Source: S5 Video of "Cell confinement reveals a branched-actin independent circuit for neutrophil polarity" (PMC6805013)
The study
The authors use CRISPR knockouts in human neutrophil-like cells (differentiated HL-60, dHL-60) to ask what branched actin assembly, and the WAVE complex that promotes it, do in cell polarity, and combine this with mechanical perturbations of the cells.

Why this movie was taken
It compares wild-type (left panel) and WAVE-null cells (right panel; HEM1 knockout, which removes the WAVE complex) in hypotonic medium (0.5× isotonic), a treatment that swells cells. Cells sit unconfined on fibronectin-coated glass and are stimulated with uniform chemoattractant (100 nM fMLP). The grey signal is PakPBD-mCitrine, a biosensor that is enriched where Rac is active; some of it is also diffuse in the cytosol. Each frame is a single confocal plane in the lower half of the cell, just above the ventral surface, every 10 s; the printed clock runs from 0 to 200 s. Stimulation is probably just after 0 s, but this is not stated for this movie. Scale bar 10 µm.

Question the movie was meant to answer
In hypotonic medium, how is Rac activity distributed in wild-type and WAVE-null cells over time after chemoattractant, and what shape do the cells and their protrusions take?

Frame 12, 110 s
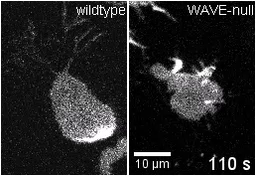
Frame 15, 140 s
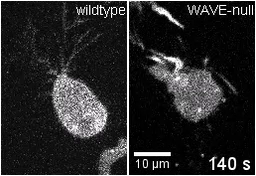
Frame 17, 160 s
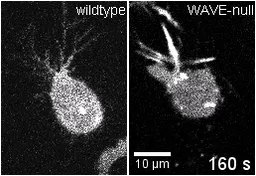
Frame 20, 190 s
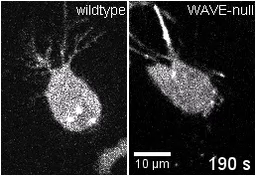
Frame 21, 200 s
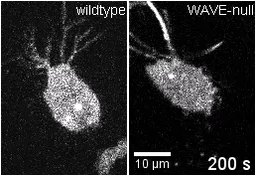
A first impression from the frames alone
Complete loss of an established Rac front under uniform chemoattractant, followed by reversal of the cell. Seen: the PakPBD crescent shrinks to one corner (110 s), blurs inward (120 s) and is gone by 130 s. The cytosolic signal recovers and the smooth egg-shaped body slips back toward its fibres until 200 s. Known: dHL-60 cells often keep a front under uniform fMLP, and HL-60 cells also have Rac-dependent inhibition. Inference: the single front may have switched itself off through adaptation, rising tension or local inhibition, with no rival front to take over. The backward slip may then be elastic recoil on attached fibres, so loss of polarity would mechanically reset position. Only one cell was followed, and the front may have lifted out of the plane.

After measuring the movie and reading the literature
Neutrophil front fades and the cell slides back
About two minutes after a uniform dose of attractant, the active front of one swollen neutrophil-like cell switches off, and over the next 80 seconds its body moves about 5 micrometres back toward the fibres still attached at its rear; the fading is the usual response, while the slide was seen clearly in this one cell.

First, what this movie cannot show: one hypotonic wild-type cell, one plane, no force or myosin measurement. Adaptation, tension and recoil as causes are untested here.

The cell does what the first reader described. Its Rac front peaks at 90 s, narrows at 110 s, blurs inward at 120 s and is gone at 130 s; the score falls from 0.180 to 0.038 and then near zero, while cytosolic signal rises. Bright spots at the old front corner later show that local probe accumulation is not wholly absent. The body then moves 4.4-5.6 µm back by 200 s under eight segmentation settings, against fibres that stay fixed.

The fading is ordinary. The authors print this cell with 0.09 at 90 s and 0.01 at 150 s, and plot a hump returning to near baseline for 204 hypotonic wild-type cells. Isotonic cells show the same hump, and phospho-Pak is transient in both media. In S4, 12 of 21 wild-type tracks fell below half their peak. It is not universal: 9 of 21 did not, the S3 cell lost about half, and the Fig 3C wild-type cell held its score to 180 s. Rac-dependent negative feedback, shown in HL-60 cells by optogenetics, is the best candidate cause. Tension is less favoured, since 0.5x medium did not change tether force in WAVE-null cells and 140 mOsm did not in another study, but neither measured tension during a collapse.

Focus alone is unlikely, though the 18% in-plane dip at 120 s allows some lifting. Phototoxicity is unlikely, because imaged but unstimulated cells hold a flat score. Two circumstances could have made this cell extreme: the gap to a neighbour closed to 2.0 µm just as the front failed, and fMLP was added in imaging medium, which may have partly restored tonicity.

The slide is the part I did not find discussed. Recoil is possible but not shown: motion is slow, nearly steady and fastest at the end. Contraction, or rear re-extension with the fibre/cytosol ratio doubling, would also fit; no rear Rac crescent is seen. It does not repeat in S3, and in S4 only 1 of 5 cells that had moved forward came back by about half, while 3 went on. Motion not following GTPase polarity is already known in HL-60 cells.

Verdict: the fading is real and plotted by the authors; the slide is a single-cell observation without a tested cause.

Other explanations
1. Front lifted out of the single plane: about 10% as sole cause. For: one plane; 18% dip in in-plane signal at 120 s with inward blur; area falls 3404 to 2663 px. Against: signal returns as cytosolic fluorescence, the edge itself retreats, suspension phospho-Pak also decays. Not excluded without a volume.
2. Active re-extension at the rear: about 20% for the slide. For: fibre/cytosol ratio doubles, tuft grows at left fibre base. Against: no membrane crescent at the rear, score near zero; refilling would look alike.
3. Contact with or approach to the neighbouring cell: about 12% for the timing. For: gap falls to a minimum of 2.0 µm at 110-120 s, then opens. Against: no visible contact; the population fades without needing it. Thin dim protrusions could touch unseen.
4. Rising membrane tension: about 15% as main cause. Against: 0.5x did not change tether force (WAVE-null, Fig 4C); 140 mOsm left tension and polarity unchanged. Neither measured tension during collapse.
5. Tonicity step: about 10%. fMLP came in an equal volume of imaging medium; if isotonic, the final medium was about 0.75x. Isotonic cells fade without it.
6. Phototoxicity: under 5%. Unstimulated imaged wild-type cells hold a flat score near 0.08 (S3 Fig, n = 131, confined).

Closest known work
Nearest: PMC10553818 (opened). In HL-60 cells Rac activity declines after a step in PIP3, needs Rac signalling, and overshoots toward the previously unstimulated side. Differs: optogenetic PI3K, no swelling, no slide on fibres.
PMC6805013 (source, opened): same cell; loss scored, slide unremarked.
PMC8595366 (opened): motion reverses before Cdc42 polarity flips. Differs: rear receptor activation in channels.
PMC4900667 (opened): 140 mOsm leaves tension and polarity unchanged, 70 mOsm abolishes polarity. Differs: shock to already stimulated cells.
PMC10245588 (opened): fMLP-induced swelling aids migration; no front collapse in passages read.
PMC6414652 (abstract only): recoil of stretched matrix fibres moves cells; there the matrix recoils.
Two searches on retraction fibres gave no neutrophil sliding back on its own fibres; they cover titles and abstracts only. What is left as new: the 5 µm slide in one cell.

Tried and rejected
Stage drift: rejected (fibres fixed). Bleaching: rejected (signal recovers). Threshold artefact: rejected for the slide (eight settings), though rear-edge size depends on whether fibre bases are masked. Elastic kinetics: not decided. My earlier count of 4 of 10 S4 cells moving back more than 2 px is dropped as support: two of them had hardly moved forward, and restricting to forward movers gives 1 of 5. S4 scores use colour-table intensity and isolated cells only. WAVE-null cell of this movie: moves steadily toward its bright fibres from about 40 s to 200 s, with no out-and-back. S3 ARP2-null score was never high, so uninformative.

